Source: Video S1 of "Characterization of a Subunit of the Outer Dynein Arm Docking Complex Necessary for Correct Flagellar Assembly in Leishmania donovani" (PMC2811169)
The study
Leishmania donovani is a single-celled parasite. Its promastigote form, carried by sandflies, is spindle-shaped with one long flagellum at the front end. The authors study LdDC2, a predicted subunit of the complex that docks outer dynein arms (motor proteins) onto the microtubules of the flagellum. They delete both copies of its gene and compare the deletion lines with unmodified parasites.

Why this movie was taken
It shows the unmodified wild-type promastigotes (strain 1SR) and is the reference for two companion movies of deletion clones. It is a single light-microscopy view of live parasites, with no fluorescent marker described; colour reports nothing specific. The parasites are the small bright specks. Ruled straight lines cross the field; the paper does not describe them. Magnification, frame interval, duration and scale are not given, and there is no printed clock or scale bar.

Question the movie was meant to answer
How do wild-type promastigotes behave over time, and do individual cells change position in the field, and if so how?

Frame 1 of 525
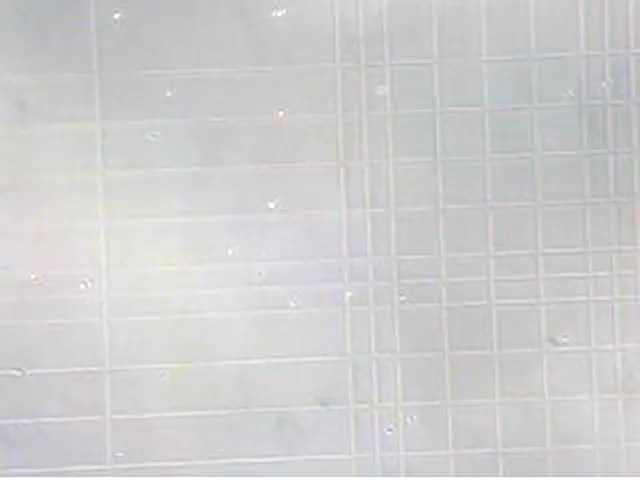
These wild-type promastigotes should be free swimmers, each driven by the single flagellum at its front end. In Leishmania and related trypanosomatids, dynein arms slide the outer doublets of the flagellum's 9+2 microtubule axoneme past one another, using ATP, and the sliding is converted into bending. Symmetric waves running from tip to base pull the cell forward flagellum-first, while an asymmetric base-to-tip beat rotates it (PMC7595685); in the sandfly, directional motility is needed for the parasite to colonise the gut (PMC6615630). In the related L. mexicana, outer dynein arms are required for the tip-to-base beat (PMC12637542). A docking complex anchors them, and LdDC2 is a predicted subunit. Here that gene is intact, so this movie sets the normal behaviour against which the deletion lines are judged.

At the start, roughly twenty parasites lie scattered through the fluid, mostly singly, with a few close pairs that could be dividing cells, neighbours or chance overlaps. Some are sharp, bright specks and others pale and blurred, so they probably occupy different depths, with room to swim in three dimensions. Flagella are not resolved, and one frame cannot separate swimming cells from still ones. The ruled lines, probably a counting chamber, give fixed references: flagellar propulsion should carry cells along independent paths, whereas fluid drift would move neighbours together.

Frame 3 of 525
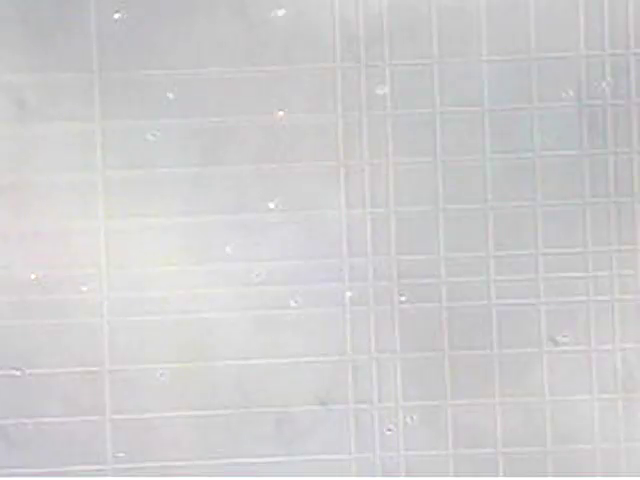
A few parasites are already shifting independently, the first hint of self-propulsion, while most hold their positions over these two frame steps. Against unmoving ruled lines, one cell left of the centre moves slightly up and another, nearer the top, slightly down, each by less than about a body length. Fluid drift should carry neighbours together, so these opposed shifts fit separate flagellar beats better, although steps this small could also be jitter or wobble.

Other cells change outline more than position. Beside the left-hand vertical line, a double-looking parasite becomes one compact speck by the third frame, and two faint cells sharpen into small rings. A spindle-shaped body that rolls, tips end-on or changes depth would do this, probably driven by its flagellum, but video compression may exaggerate so abrupt a change. The double outline therefore need not have been a dividing pair. The stationary cells may simply be pausing or swimming too slowly to register yet.

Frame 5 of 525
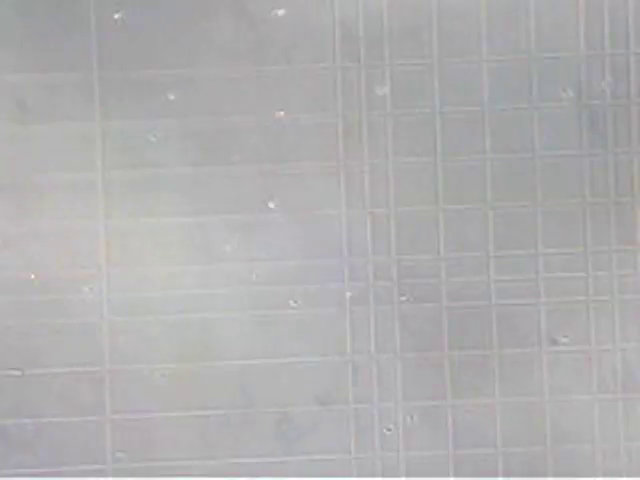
The parasites make little net progress over these two frame steps: most hold station against the ruled lines, and none makes a clear swimming run. The cell beside the left-hand vertical line edges toward the line by less than half a body length and turns from a compact speck into a paler, broader shape. The two cells that shifted up and down at frame 3 each add a still smaller step on the same heading. Bulk flow is unlikely, since these steps differ in direction and bright neighbours do not share them.

Near the centre, one ring-like cell narrows to a thin streak and at the same time slips left and slightly down by a third to a half of a body length. A spindle-shaped body that turns as it starts to swim would do this. However, the whole field dims at the same time and several faint cells lose contrast together, so the sharpening I described at frame 3 was probably partly an exposure or compression effect, not reorientation. With the frame interval unknown, the stillness of the rest cannot separate paused flagella from beating too slow to register so far.

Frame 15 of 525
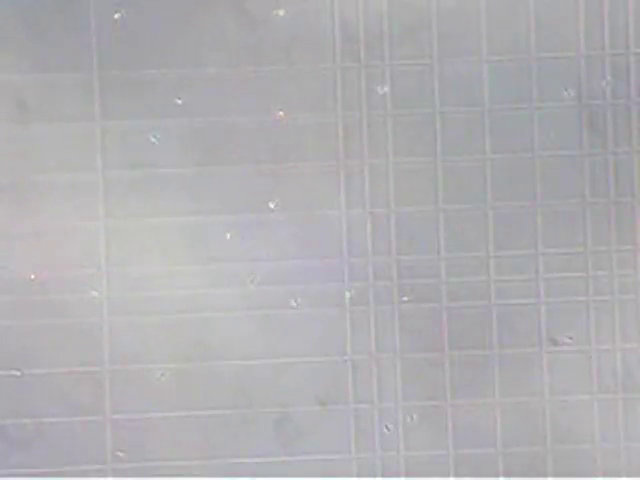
Three promastigotes are now clearly swimming, and each keeps its own heading. The cell left of the centre travels steadily up by roughly one to two body lengths, the one nearer the top goes down and to the right by about one, and the cell beside the left-hand vertical line reaches that line. A fourth, the faint ring-like cell near the centre, has slipped left and then down by about a body length since the start, so it is probably swimming too. Their gradual, sustained progress argues against Brownian jitter, and the different directions, past neighbours that stay put, argue against flow. Flagellar propulsion is the best explanation, probably from tip-to-base waves powered by dynein, although no flagellum is resolved. This also shows that the small opposed shifts at frame 3 were the start of real runs.

The upward swimmer sharpens as it goes, so it may be changing depth or tilt, and an upper-left cell lengthens into a slanted streak, probably by turning. Most other cells hold position; they may be resting on the glass, paused or wriggling in place, so motility is uneven even with LdDC2 intact.

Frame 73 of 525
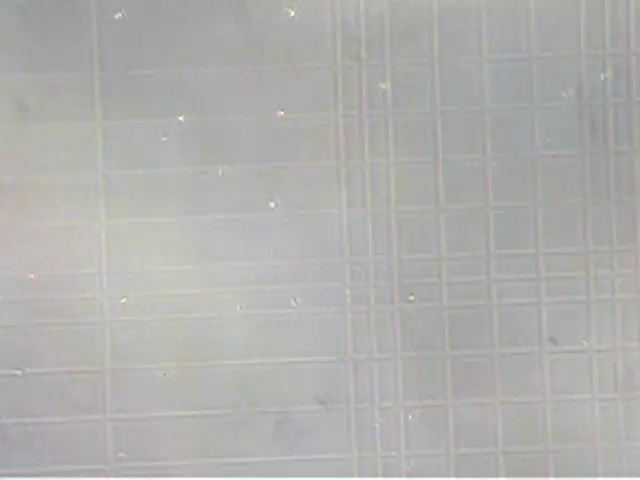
The wild-type promastigotes keep swimming independently, and their paths now differ in shape as well as heading. The upward swimmer holds its overall course at a steady pace for about six or more body lengths, passing a bright neighbour that stays put; this makes bulk flow or Brownian motion very unlikely. Its path is not a plain line but a regular weave, swinging from side to side about once every 15 frames by roughly a quarter of a body length. That is how a helical path would look from above, and the non-infective promastigotes of L. mexicana swim along helical paths (PMC8238501). The swimmer nearer the top runs down and right, then hooks smoothly back left without losing speed and slows only at the end, as would happen if its flagellum beat asymmetrically, though the waveform is not resolved. The cell that reached the left-hand vertical line crosses it, then slows, so speed also varies within a run.

The faint central cell carries on down and left, and one at the right of the field separates from a dark spot that remains fixed. My frame 15 count of swimmers was therefore too low. Several cells still hold position, perhaps paused or attached to the glass, so with LdDC2 intact the population combines sustained runs, turns and stillness.

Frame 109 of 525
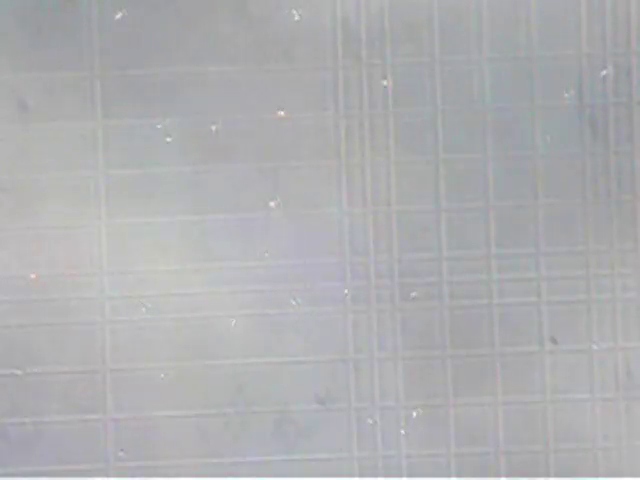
The promastigote that hooked back left now shows a pause before a new run, while the other swimmers keep their headings. For roughly 20 frames, until about frame 90, it creeps at about a quarter of its running speed; it then swings down and left and speeds away again, passing just above a cell that hardly moves, and becomes paler and broader as if changing depth or tilt. In L. mexicana an asymmetric base-to-tip beat rotates the cell between runs (PMC7595685), and a spell of that beat would explain slowing and turning together, but the beat is not resolved here.

The upward swimmer covers another four to five body lengths with only a slight leftward drift, still weaving regularly from side to side, which fits sustained tip-to-base waves. The cell that crossed the left-hand vertical line has not stopped: it moves slowly to the right and down, so it probably beats weakly or meets drag near the glass. Another promastigote climbs from the lower edge and sharpens. Neighbours of these cells remain almost fixed or shift slightly in other directions, which again argues against flow. With outer-arm docking presumably normal, speed still differs widely between cells; why some stay put is unclear.

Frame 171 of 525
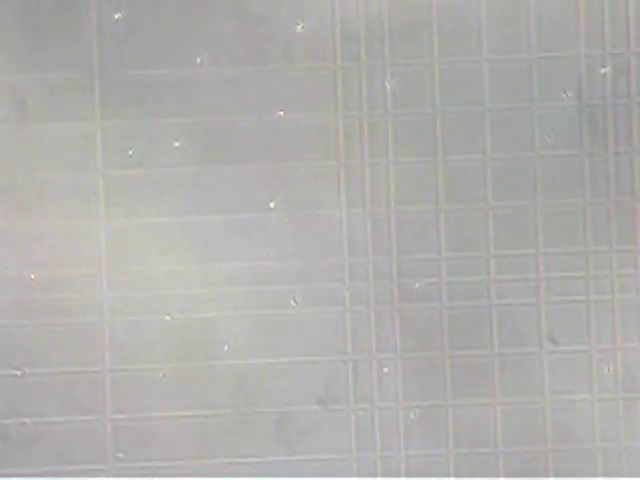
The fastest promastigotes keep up long, steady runs: the original upward swimmer and the cell climbing from the lower edge each gain six to seven body lengths, at similar speeds. Both keep one overall course but weave about it, the climber more widely, by up to half a body length. This fits continuous tip-to-base beating while the body rolls along a helical path, though neither waves nor rolling are resolved. The climber passes between a cell that stays in place and one that creeps left by about one and a half body lengths, so its own flagellum must be driving it.

Other swimmers steer. The cell that hooked left now bends downward, slows through the turn to about half speed, then continues down and left, perhaps after an asymmetric or base-to-tip beat. The cell beyond the left-hand vertical line creeps, then picks up pace and veers down, so its slowness at frame 109 was not fixed. The upper-left neighbour I described as hardly moving has drifted about a body length right.

A cell on a central ruled line fades from view, probably by changing depth. Several specks have not moved since the start; they may be attached, inactive or not parasites.

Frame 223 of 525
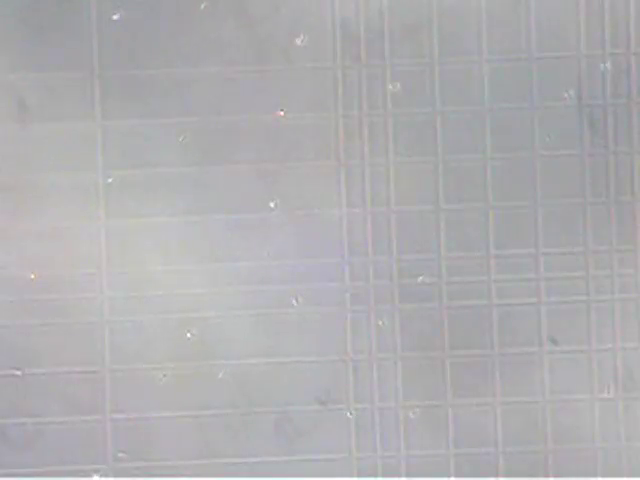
Wild-type promastigotes keep up sustained flagellar propulsion, and several adjust their course without stopping. The original upward swimmer gains another six or so body lengths at an even pace and reaches the top of the view, while the climber keeps rising a little more slowly with almost no turning. Such persistence fits repeated, regular tip-to-base waves, though none is resolved.

The cell that hooked left first heads downward, then swings left again toward the left-hand vertical line, so its turns go both ways and are not a fixed circling bias. Another lower-left swimmer goes straight down, then bends left as its body shows as a slanted streak along the new heading, as a spindle swimming lengthwise should. Its neighbour travels down and right, so flow cannot explain both.

Exchange with other depths probably continues: one cell sharpens almost in place beside a central line, and another enters at the lower edge. A far-right cell moves steadily down by two to three body lengths, yet several others stay fixed.

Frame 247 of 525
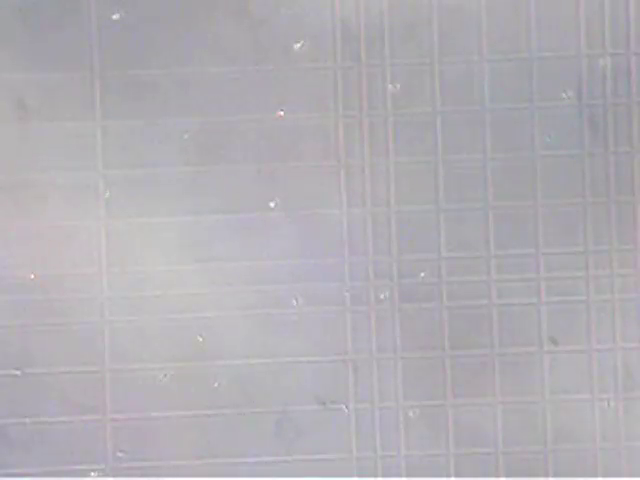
Flagellar propulsion stays steady in the active promastigotes over this short interval, while the rest hardly move. The clearest run is by a cell among the central ruled lines, probably the earlier climber: it rises by about two to three body lengths at an even pace. Its outline shifts between a compact speck, a faint ring and a double spot as it goes, as a spindle-shaped body might if it rolls or tilts while swimming. The upward swimmer has left through the top of the view.

The cell that swung left now heads down along the left-hand vertical line, slowly and smoothly by about a body length, so its course has changed again. Two lower-left cells move about as far, one right and slightly down, the other down and left, so they are steering independently. Several bright specks beside these swimmers remain fixed or shift only marginally. Intact LdDC2 thus goes with sustained swimming in some cells, but the movie does not reveal why others stay put.

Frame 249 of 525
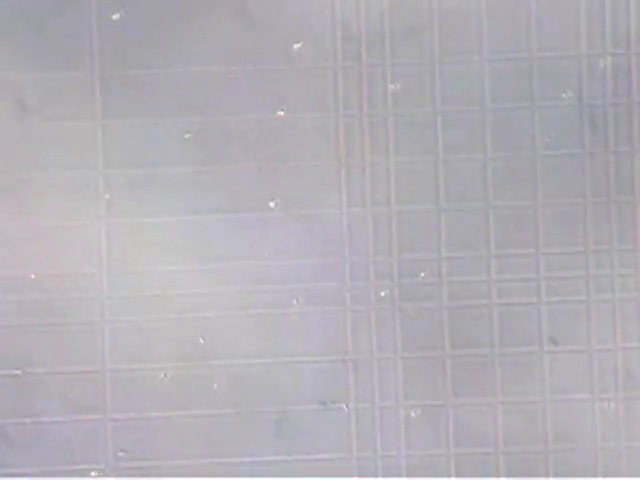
The swimming promastigotes advance only a fraction of a body length over these two frame steps, each along the heading it already had, so flagellar drive continues without a visible stop or reversal. The cell climbing among the central ruled lines edges upward, the one beside the left-hand vertical line inches down, and the two lower-left swimmers move slightly down and apart, one to the right and one to the left. These shifts are small enough to be jitter on their own, but they agree with the longer runs, so slow, steady progress is the better reading.

The climber also changes from a blurred double spot to one compact bright speck, and an upper-left cell goes from a faint dot to a short horizontal streak. Spindle-shaped bodies rolling or tilting as they swim could do this, although compression makes such quick changes uncertain. The bright stationary cells still hold their places.

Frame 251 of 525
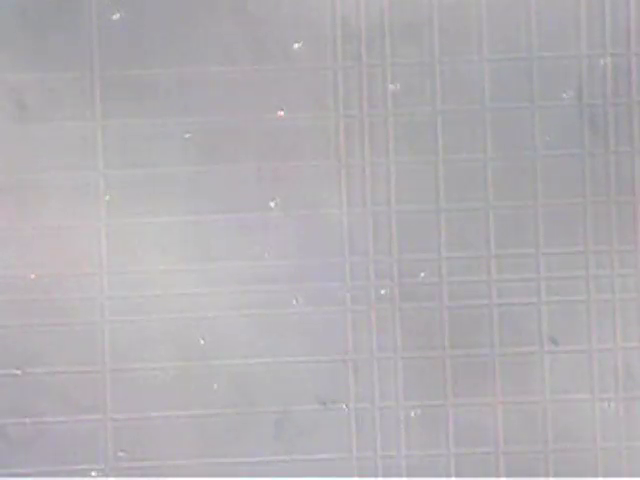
The active promastigotes keep their headings but barely advance, so the frames show no new run, turn or stop. The cell beside the left-hand vertical line inches down and the climber among the central lines edges upward, each by a small fraction of a body length. These opposite shifts match their earlier paths, so slow flagellar propulsion remains likelier than flow, though either step alone could be jitter.

Both lower-left swimmers stay visible, almost in place. A faint cell to their left, which has not travelled since the start, smears away in the last frame step. A cell going out of focus would fade more gradually, and elsewhere two streaked cells become compact spots in the same step, so compression probably erased its weak image. That coincidence also weakens my frame 249 suggestion that sudden outline changes showed rolling or tilting. The bright stationary cells still hold position.

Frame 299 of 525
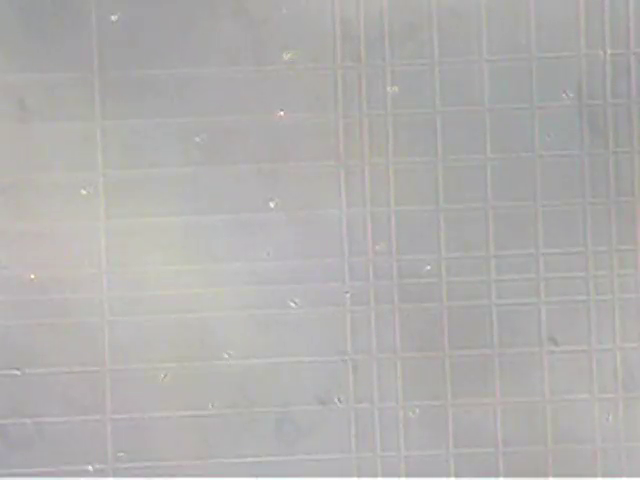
The most informative promastigote is the one at the left-hand vertical line, which reorients by two routes in one interval. It runs down and left across the line, then curves until it heads up, a broad hook over several body lengths made at running speed. This fits a gently asymmetric beat of its flagellum. In the last several frames it slows to about a third of that speed or less, so a pause is ending the hook. The climber, by contrast, rises about five body lengths on a steady overall course, weaving from side to side and fading toward the end as it probably changes depth.

In the lower left, one swimmer continues right and down, and another moves slowly down. The stationary cell whose image smeared away at frame 251 is visible again where it was lost, which supports image compression rather than departure. Another cell gradually appears in place on a central ruled line, probably by changing depth.

Two upper cells creep a body length or two in different directions, while several bright specks stay fixed, so flow remains unlikely.

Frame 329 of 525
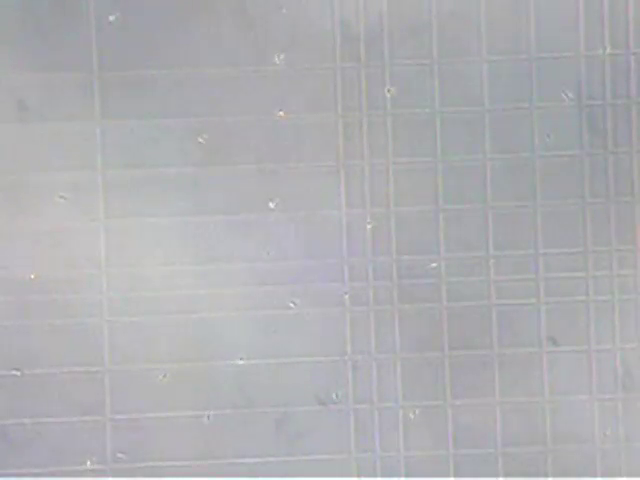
The promastigotes' flagella keep driving separate courses, and the main change is again steering. The cell that had hooked upward beyond the left-hand vertical line stays near standstill for a few more frames, then sets off left and slightly down for two to three body lengths, nearly a right angle from its last heading, and shows as a streak along that path. Slowing before a sharp turn suggests that its flagellum changed its beat, perhaps to base-to-tip, though this is not resolved. In the lower left, one swimmer goes down until it meets a ruled line, then travels right along it for about a body length. It may be following an etched edge, but its usual weaving path would give the same turn, and its lower neighbour crosses another line without deflecting.

The climber rises two to three body lengths with a slight leftward drift and sharpens again, so its fading at frame 299 was probably a temporary change of depth or contrast.

A central cell changes its tilt almost in place, hinting that some non-travelling parasites are wriggling. Upper cells creep in different directions by about a body length or less, while several specks remain fixed.

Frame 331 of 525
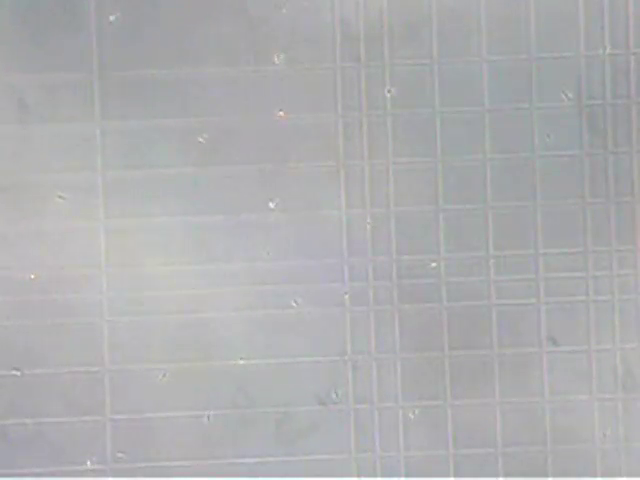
The promastigotes make no clear run, turn or stop over these two frame steps, so there is no sign that any flagellum has changed its drive. The climber makes the largest shift, upward by a small fraction of a body length as its image weakens, which extends its earlier course although one such step could be jitter. The swimmers beyond and near the left-hand vertical line barely advance, and the one on the lower ruled line has almost halted there.

A bright streaked cell among the central lines shortens to a compact spot, and a cell on a nearby line dims. Both changes come in the same frame step as a small field-wide shift in background tone, so compression probably explains them better than two cells rolling at once. This makes outline change alone weak evidence for wriggling in place, including the central tilt change I noted at frame 329.

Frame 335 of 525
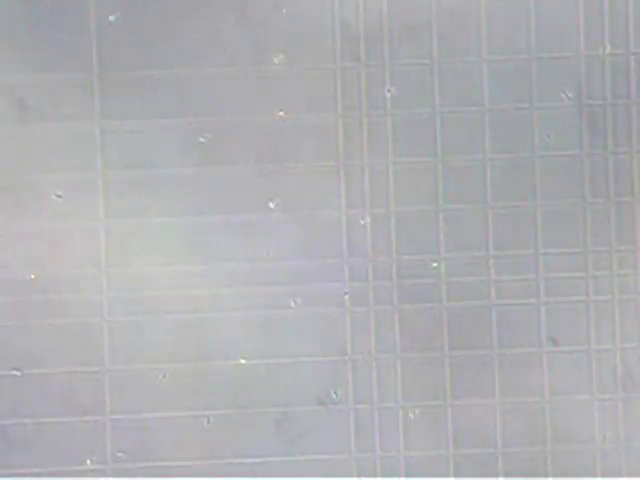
The promastigotes' flagella go on driving slow, separate movements, with no clear stop or reversal. The climber gives the best evidence. It advances in every frame step and covers most of a body length in all, now going left about as much as up, where before it mainly rose. A slightly asymmetric beat could be steering it that way, but the stretch is too short to call a lasting turn.

Beyond the left-hand vertical line, the swimmer edges left and a little up, while the one following a ruled line in the lower left creeps right, still along that line. An upper-left cell shifts right by less than half a body length. These smaller shifts could be jitter, although the first two extend earlier runs. Several bright neighbours, some close to the climber, stay in place, so fluid drift does not explain its steady progress. The ring and compact-spot changes again add little evidence of rolling.

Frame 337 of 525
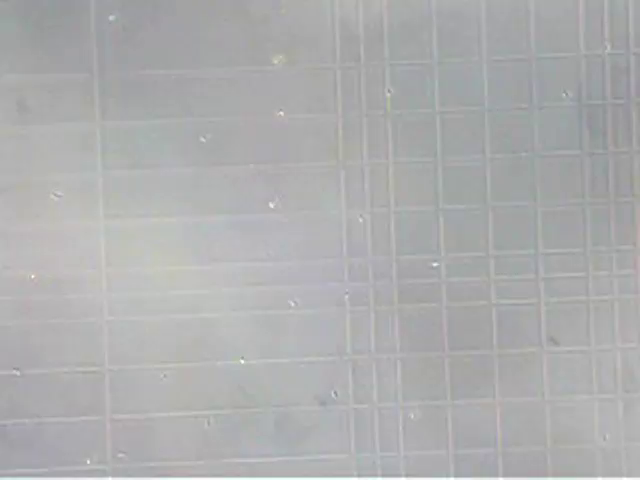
The climber among the central ruled lines keeps its new heading, moving left and slightly up by less than half a body length. This extends the leftward bend seen at frame 335; a slightly asymmetric flagellar beat could be steering the cell, but one swing of its regular weave would look the same over so few frames. The swimmer beyond the left-hand vertical line also edges left and up, with its body now a slanted streak.

The lower-left swimmer on the ruled line stays almost still, and the cell near the bottom of the left-hand vertical line does not measurably advance. A cell just left of the central lines shows no net shift in these two steps, though it has been creeping slowly up and left for a long time. Two faint cells, at the top and upper right, vanish in the same step as a field-wide tone change, so compression, not departure, probably removed them. Most bright cells hold position.

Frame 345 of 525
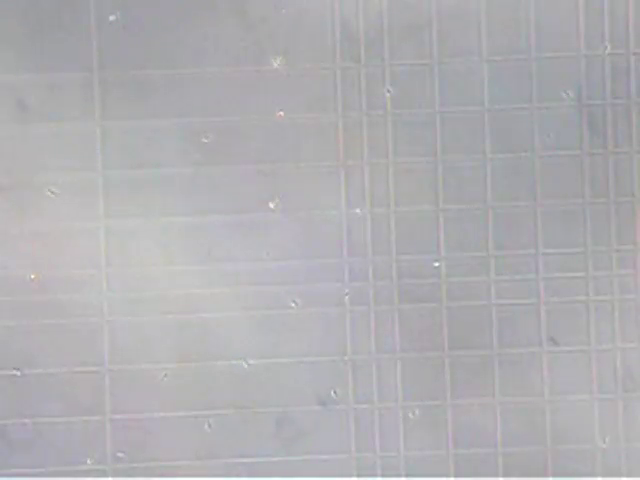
The climber among the central ruled lines keeps an even pace but swings back toward its earlier course, gaining nearly a body length that is mainly upward and only slightly leftward. Its heading has swung like this since it entered, so the leftward bend at frames 335 and 337 was at least partly one swing of that weave and need not mean that its flagellum changed its beat. Beyond the left-hand vertical line, the other swimmer still moves left and up, so its slow curve upward is sustained.

The lower-left swimmer that had almost halted on a ruled line, for about a dozen frames, starts off again right and down partway through, while its compact spot lengthens into a streak along that direction. Movement and shape change together over several steps, so this established swimmer is probably ending a brief pause, or the slow phase of its own weaving path; it has shifted only about half a body length. The faint top and upper-right cells are visible again, supporting compression over departure. Most others stay put.

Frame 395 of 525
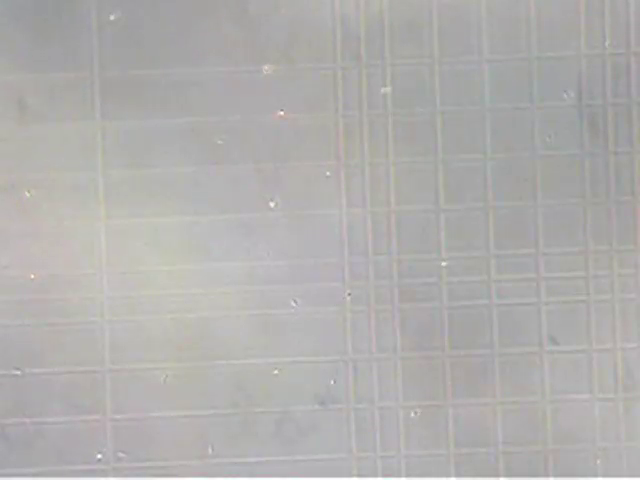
The promastigotes keep up flagellar propulsion on separate courses, and steering again shows best in two cells. The climber advances evenly by about four to five body lengths, moving almost as far left as up while it crosses the central vertical lines. It still weaves, but the average course has now turned left, so a slow bend underlies the swings I described at frame 345; a slightly asymmetric beat is probably curving its path. The swimmer beyond the left-hand vertical line goes left and up, then arches over and heads down at nearly running speed, again a smooth curve that a stronger asymmetry could give.

The lower-left swimmer that paused on a ruled line now runs steadily right by about three body lengths and slants away below the line, so the etched edge was not holding it. A neighbour travels straight down by two to three body lengths, while another to its right creeps up by about one. Upper cells shift in different directions by about one body length, and several stay fixed, so flow cannot explain the pattern.

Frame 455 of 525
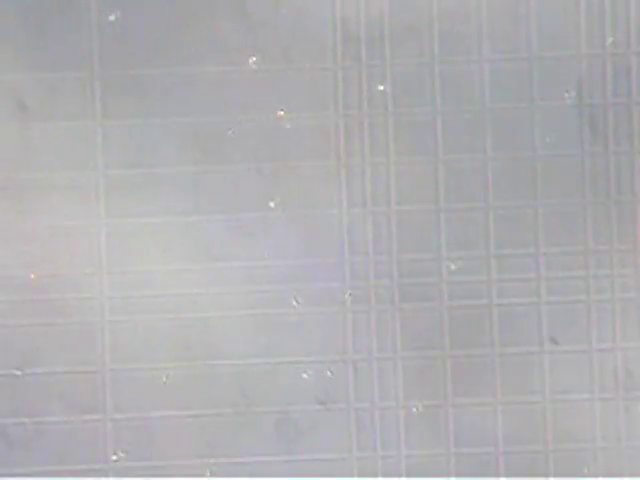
The promastigotes' flagella still drive cells along separate courses, and one swimmer pauses before turning while others come up against neighbours. The cell that had arched downward near the left edge holds its place for about 15 frames, then sets off left, roughly a right angle from its last heading, and leaves the view by about frame 441. This repeats its earlier pattern of slowing before a sharp turn, as a temporary switch to base-to-tip beating would produce, though the beat is not resolved. The climber runs up and left for about six body lengths at an even pace and ends just beside a bright cell that has not moved, so its leftward curve is sustained.

Near the lower end of the left-hand vertical line, one cell moves right by one to two body lengths, reaches a stationary neighbour within the first third of the interval, then stays beside it. Contact or brief sticking could have halted it, but it may simply have paused, and the two could lie at different depths.

Farther right, one cell travels right by about three body lengths while another rises by about one, narrowing the gap between them. Their independent headings give no evidence of attraction; chance crossing is enough. Other cells creep in various directions or remain fixed, so flow still cannot explain the pattern.

